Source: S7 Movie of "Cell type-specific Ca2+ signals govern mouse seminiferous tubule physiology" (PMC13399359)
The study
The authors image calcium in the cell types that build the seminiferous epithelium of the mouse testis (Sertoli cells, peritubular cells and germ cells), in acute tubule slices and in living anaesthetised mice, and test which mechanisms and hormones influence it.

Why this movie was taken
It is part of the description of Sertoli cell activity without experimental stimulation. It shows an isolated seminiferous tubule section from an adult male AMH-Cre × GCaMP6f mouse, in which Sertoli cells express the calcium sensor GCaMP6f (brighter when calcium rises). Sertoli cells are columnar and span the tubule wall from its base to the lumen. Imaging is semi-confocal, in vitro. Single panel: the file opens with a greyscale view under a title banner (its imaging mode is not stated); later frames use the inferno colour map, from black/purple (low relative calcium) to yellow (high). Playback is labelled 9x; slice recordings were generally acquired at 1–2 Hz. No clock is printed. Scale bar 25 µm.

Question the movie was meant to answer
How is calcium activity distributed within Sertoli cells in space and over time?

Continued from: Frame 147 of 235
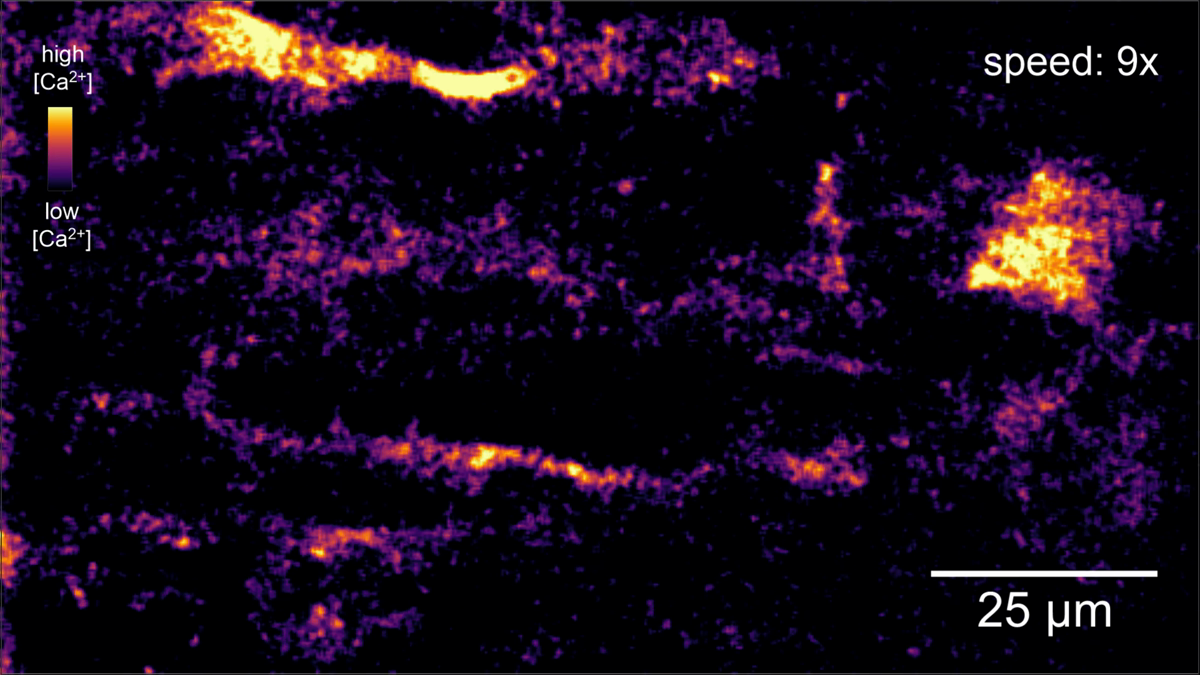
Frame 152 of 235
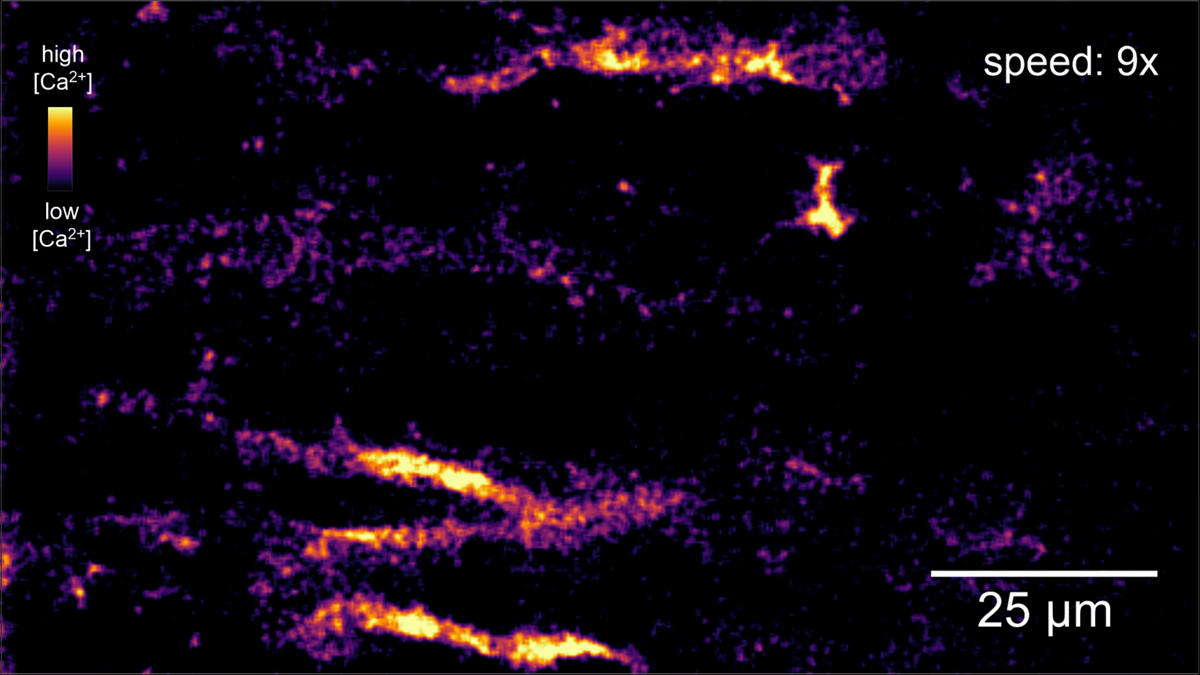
A slender Sertoli process at the upper edge fires as its swollen neighbour recovers. In frame 148 calcium rises over about 30 µm along a line roughly 3 µm from the swollen process, where a slender stretch was active early in the recording. The part of the swollen process that was still high then drops almost within a frame, while the slender stretch declines slowly. The two lines overlap at one end, so neighbouring processes or limbs probably took turns here; cytoplasm that had just recovered need not have fired again.

The two lowest processes ignite in the same frame, linked at one end by weaker signal. They may be limbs of one Sertoli cell or neighbours coupled by gap junctions, which other work places mainly between adjacent Sertoli cells (PMC9334284); coincidence remains possible. The slim process above them dims, and about three frames later the broader process beside it lights up, with a weaker arm bending toward where they converge.

The short cross-branch jumps to a second plateau, 27 frames after its first, while the wide patch beside it decays over four frames. Its flared ends and concave sides probably mark Sertoli cytoplasm squeezed between germ cells, where a narrow neck could help confine calcium. The long middle processes stay dim.

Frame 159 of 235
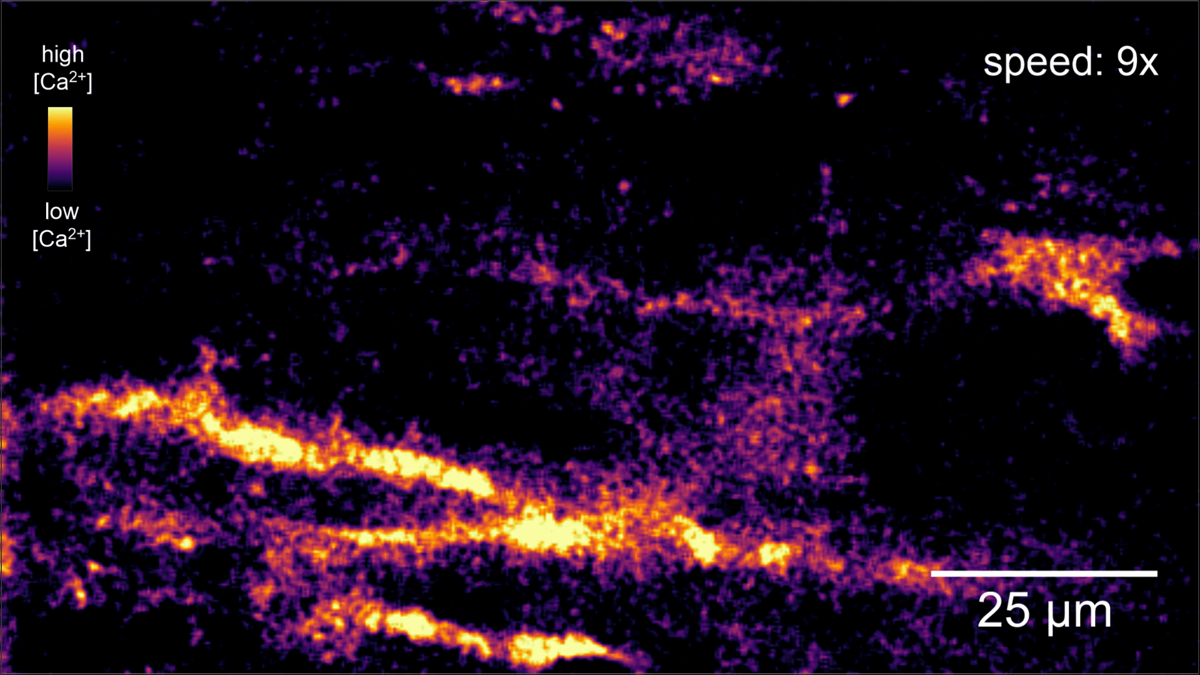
Neighbouring Sertoli compartments now join into the widest calcium activity so far. High calcium fills the meeting point of the upper two lower processes, spreads both ways from there, pauses, then advances again. It finally covers about 100 µm, with the upper process recruited toward its far end and the arm beyond the meeting point lighting in separate spots. Such stepwise gains suggest release sites igniting in turn, possibly delayed by narrow cytoplasm.

The wide patch and the faint track toward the spurred cell start to rise before a weak, diffuse signal appears in the gap between them and the lower group. That order argues against a single wave crossing from below. The bridge, about 13 µm wide, could be thin Sertoli cytoplasm around germ cells, coupled neighbours, or out-of-focus signal.

Coordination remains partial: the lowest process holds a plateau, the cross-branch collapses after its own plateau, and the upper-edge cell fades. Calcium activity thus ranges from confined branches to multi-process events, without stimulation.

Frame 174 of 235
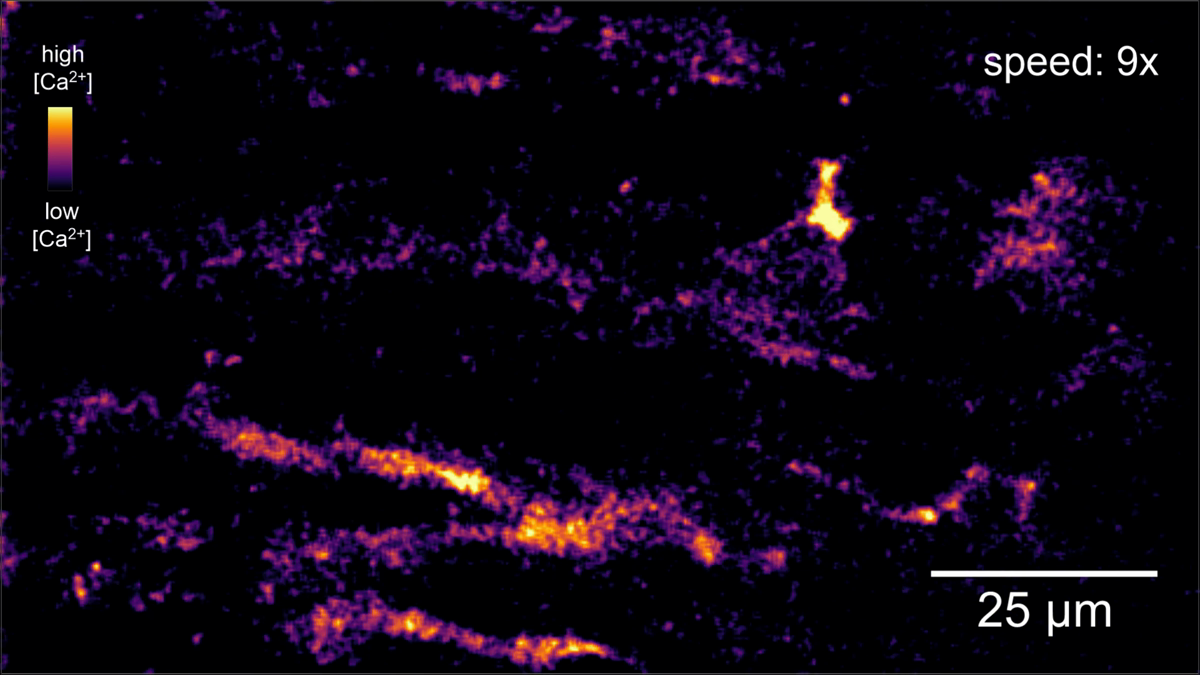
The lower Sertoli processes now end their joint calcium rise from the outside in. The diffuse bridge and the far tail beyond the meeting point drop within about two frames, the opposite end of the upper process fades much later, and the meeting point, where the rise began, is still raised. The long middle processes recovered from their trigger side first, so recovery order is not fixed; sustained release or entry at the meeting point is possible, though thicker cytoplasm would also stay visible longer.

The wide patch loses its lower limb while its opposite side strengthens and holds, then decays, so calcium shifts even within a small domain. As it fades, the cross-branch fires a third time at high intensity, 24 frames after its last start, and a thin strand lights up along a curved dark space, probably Sertoli cytoplasm hugging a germ cell.

At the field edges, a compact region that also flashed near frame 127 flashes again for about three frames, while another holds for about 11 frames before ending, again without field-wide synchrony.

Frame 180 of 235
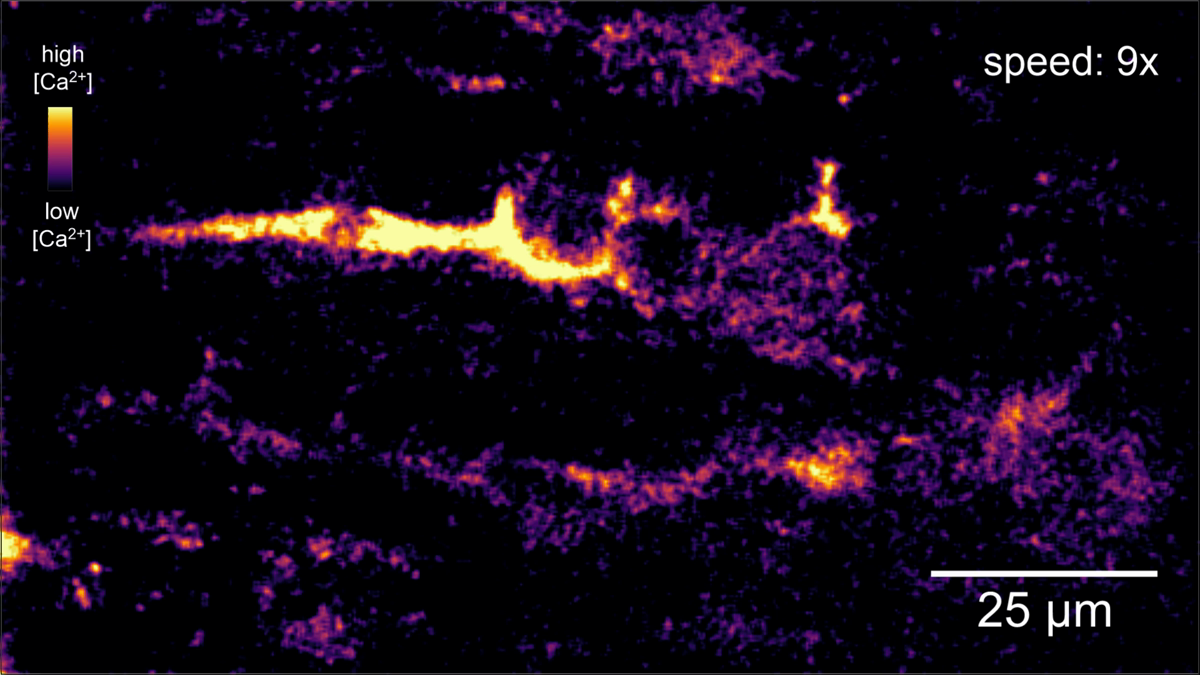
The spurred Sertoli cell, dim since about frame 121, fires again from its spur region. The curved stretch and both spurs rise in one frame; in the next the front runs roughly 30 µm away from the spurs. Its first wave followed the same line in the same direction, so a repeat after many quiet frames makes a preferred trigger site with refilled stores plausible, probably cytoplasm rich in release channels. Weak signal then broadens in a diffuse domain below the cross-branch, so calcium may also pass that way.

The lower group first receives a wave from outside. The thin strand joins the meeting point, then a separate strand lights alongside the upper process, advancing about 20 µm per frame while its origin fades. The meeting point therefore probably contains overlapping neighbours; it dims slightly before the upper process does. From frame 178, a diffuse rise beyond the strand is followed by a compact one, then by signal nearer the meeting point along the slim process. This second inward wave repeats the order seen in frames 129–131, which suggests a fixed route. The lowest process has meanwhile recovered.

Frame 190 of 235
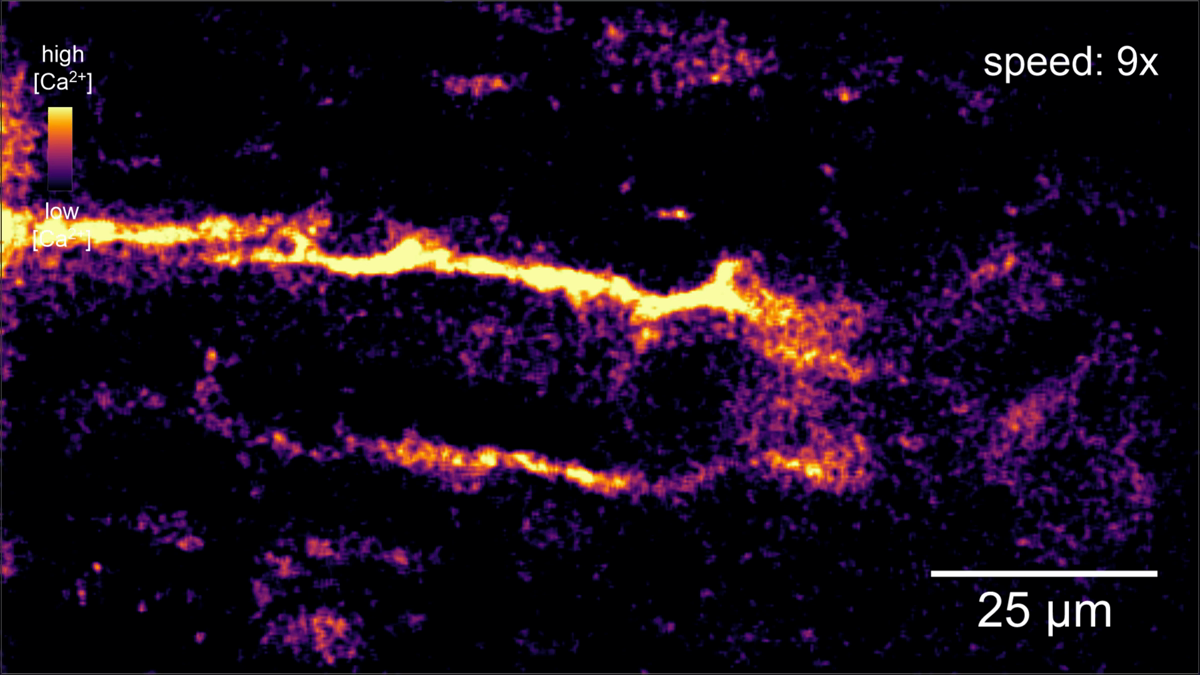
The spurred Sertoli cell completes a long wave that reaches the field edge within about two frames. A broad, weaker rise then appears there, over roughly 25 µm across the process axis, perhaps the cell's wider basal cytoplasm or its neighbours. The spur side again recovers first while the far stretch stays high, repeating the earlier order.

As it recovers, the second long process fires again alongside, over about 65 µm within two frames, with the same outline and spurs as in frames 131–138. A diffuse domain at its spur end strengthens in frame 188, the spur region ignites in 189, and the front then runs about 25 µm away from the spurs. This repeats its earlier start and direction. Both lines are high together, so they are distinct processes and not one that shifted, though they could be limbs of one cell or coupled neighbours. Weak signal again bridges around a dark space, probably a germ cell, toward the lower group.

Below, the slim process completes the inward wave: a stretch of about 25 µm rises in frame 181 and holds. The broader process at the meeting point stays weak, as expected if this wave follows the slim line. The cross-branch switches off early.

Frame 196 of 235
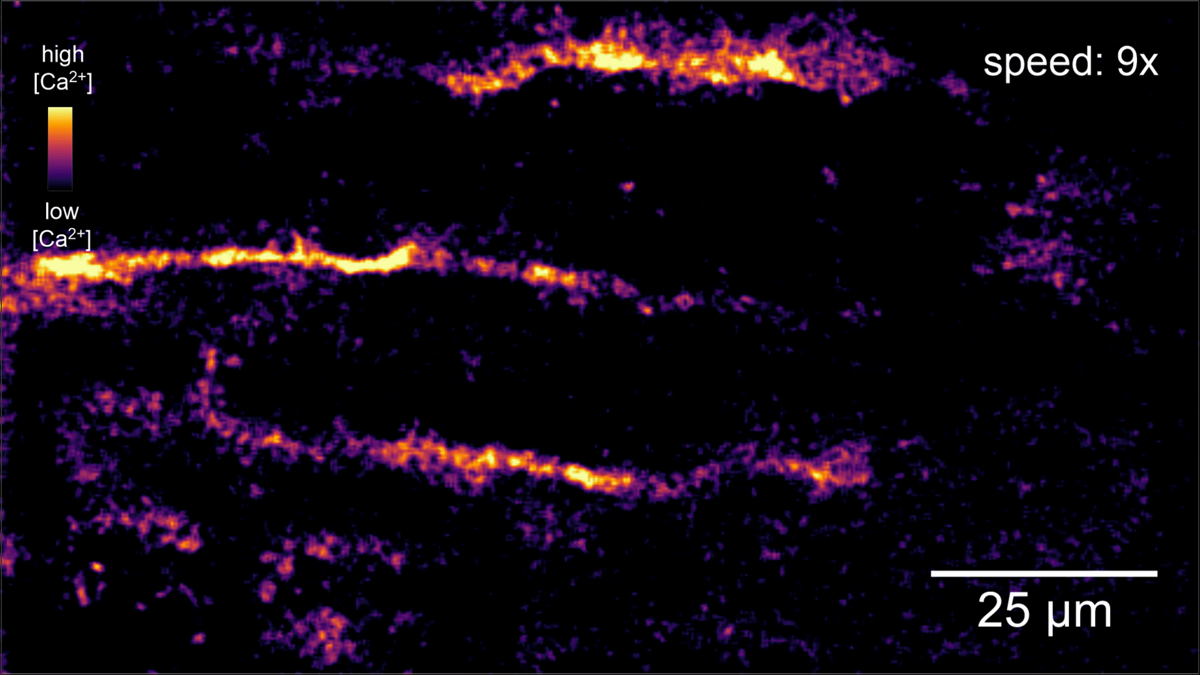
The second long Sertoli process now completes its wave away from the spurs, then recovers in the same order. High calcium advances about 25 µm to the field edge in one frame, as the spurred cell's far stretch beside it fades. The diffuse domain at its spur end and the bridge to the lower group then decline, followed over the last two frames by the spur end itself, while roughly 40 µm of the far stretch stays high. The same start, direction and recovery order as in frames 131–138 suggest a fixed route, probably carried by regenerative store release, with each stretch cleared in turn.

The slender upper-edge process starts another rise during this recovery. About 23 µm lights first, then the front spreads mostly one way to cover nearly 50 µm in the next frame, and most of it holds. It uses the line active around frame 148, not that of the swollen process. The wide patch flares compactly and largely fades within about four frames. The slim lower stretch barely changes, so brief local rises, long waves and plateaus coexist without tissue-wide synchrony.

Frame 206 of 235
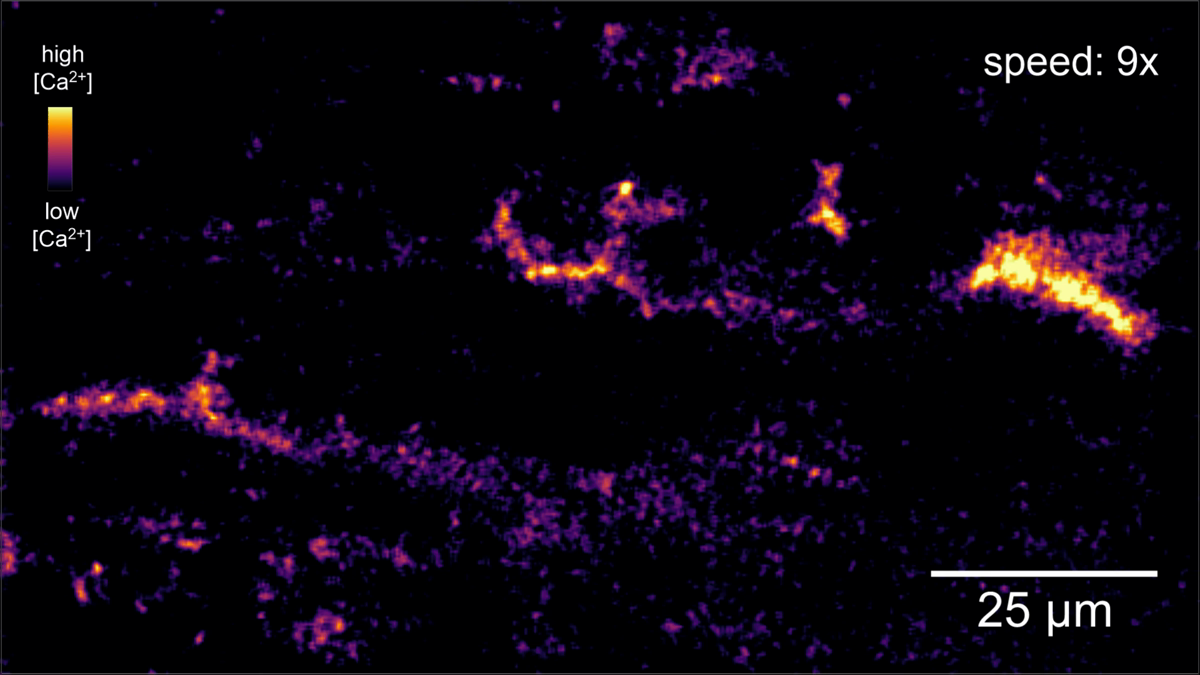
The slim lower Sertoli stretch ends its plateau as cytoplasm around a small side spur ignites. In frame 202 about 22 µm at and beyond the spur becomes high within about one frame, while the slim stretch is still raised; that stretch then fades over the next three frames. The cytoplasm between them gains only modestly, so this looks more like one segment taking over from another than an active zone drifting slowly, although hidden spread is possible. A weak diffuse rise near the old stretch could be adjacent or out-of-focus cytoplasm.

The second long process collapses within two frames, whereas the slender upper process declines over about five. The wide patch flares diffusely and fades by frame 201. The cross-branch lights for the fourth time in frame 198, 26 frames after its last start, and weakens only at the end; intervals of 24–27 frames suggest a local rhythm.

In the last two frames, the curved stretch with two spurs lights up, a new start at the spurred cell's trigger site. A 23 µm limb along the patch's lower edge ignites in the same interval, with faint signal partway between them. They may be coupled, but the order is unresolved. Because this limb is sharper than the earlier flare, the wide patch probably contains overlapping compartments.

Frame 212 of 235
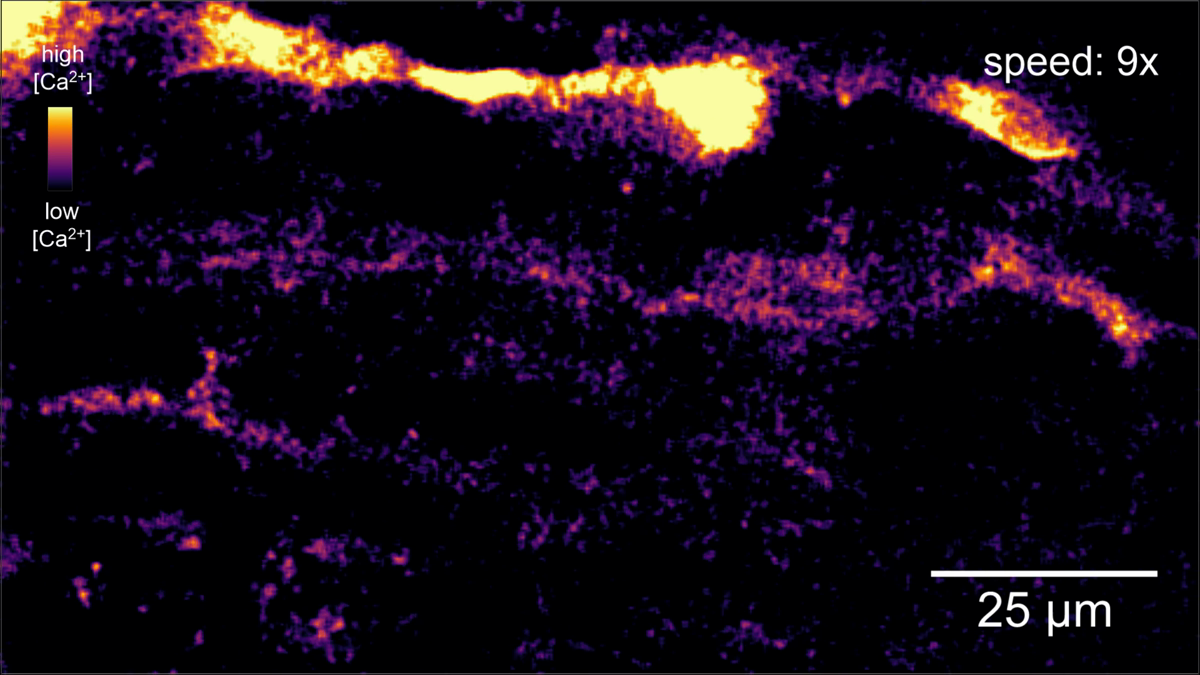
The swollen upper-edge Sertoli process repeats the large calcium rise it made around frames 138–142. Signal strengthens slightly at the broad swelling in frame 210. One frame later about 38 µm of process is high, along with the separate spot further along, and by frame 212 more than 60 µm is high, a gain of about 25 µm in one frame. The first segment, the order of recruitment and the final length all match the earlier event, so calcium follows a fixed route here. The field corner lights in the same frame as the main ignition, so a second start could be advancing to meet it. The swelling may be a trigger site, perhaps near the cell body.

The spurred cell does the opposite: its latest start fades within about two frames without launching a strong wave, showing that the trigger site does not guarantee propagation. A weak, diffuse domain then forms between it and the limb, and a bridge extends toward the lower group in frames 210–211 but is nearly gone by 212. The lower stretch keeps fading throughout, so this contact, if it is one, has not ignited it so far. The limb holds until about frame 210 before declining.

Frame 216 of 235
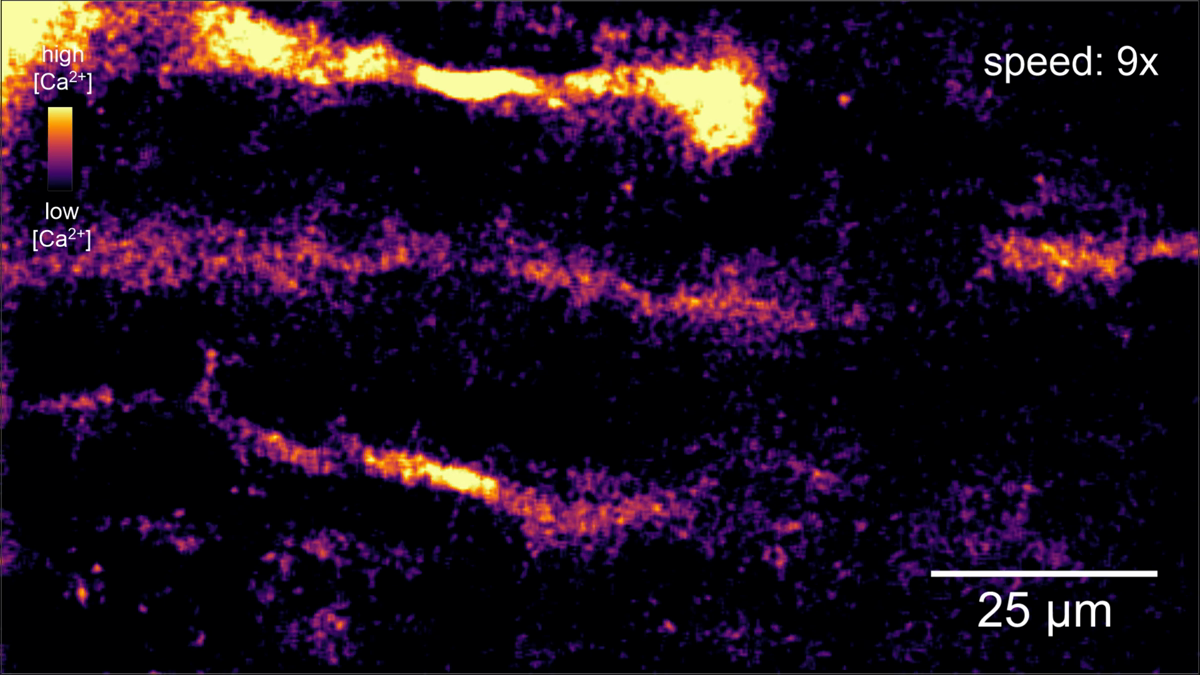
The broader lower Sertoli process fires again, now at an intermediate pace. Weak calcium appears over about 28 µm near the meeting point in frame 213, a short bright focus forms at its edge a frame later, and the front then covers roughly 25 µm toward the small side spur by frame 216. Meanwhile, activity beyond the spur drifts outward and fades. This repeats the order and pace of frames 151–153 in the same process, suggesting a recovered release pathway. Ignition comes about two frames after the bridge from the middle processes was last clear: delayed coupling is possible, but unproven.

The swollen upper process holds its long plateau, with only the swelling's margin receding, but the separate spot collapses by frame 215. As it falls, the neighbouring wide patch peaks in frame 214 with weak signal between them, then loses its oblique limb. They may be connected around a germ cell, or coincidentally timed.

The diffuse domain at the spur end of the middle processes shrinks to its lower edge while weak, diffuse calcium extends along them to the field edge, without a strong wave.

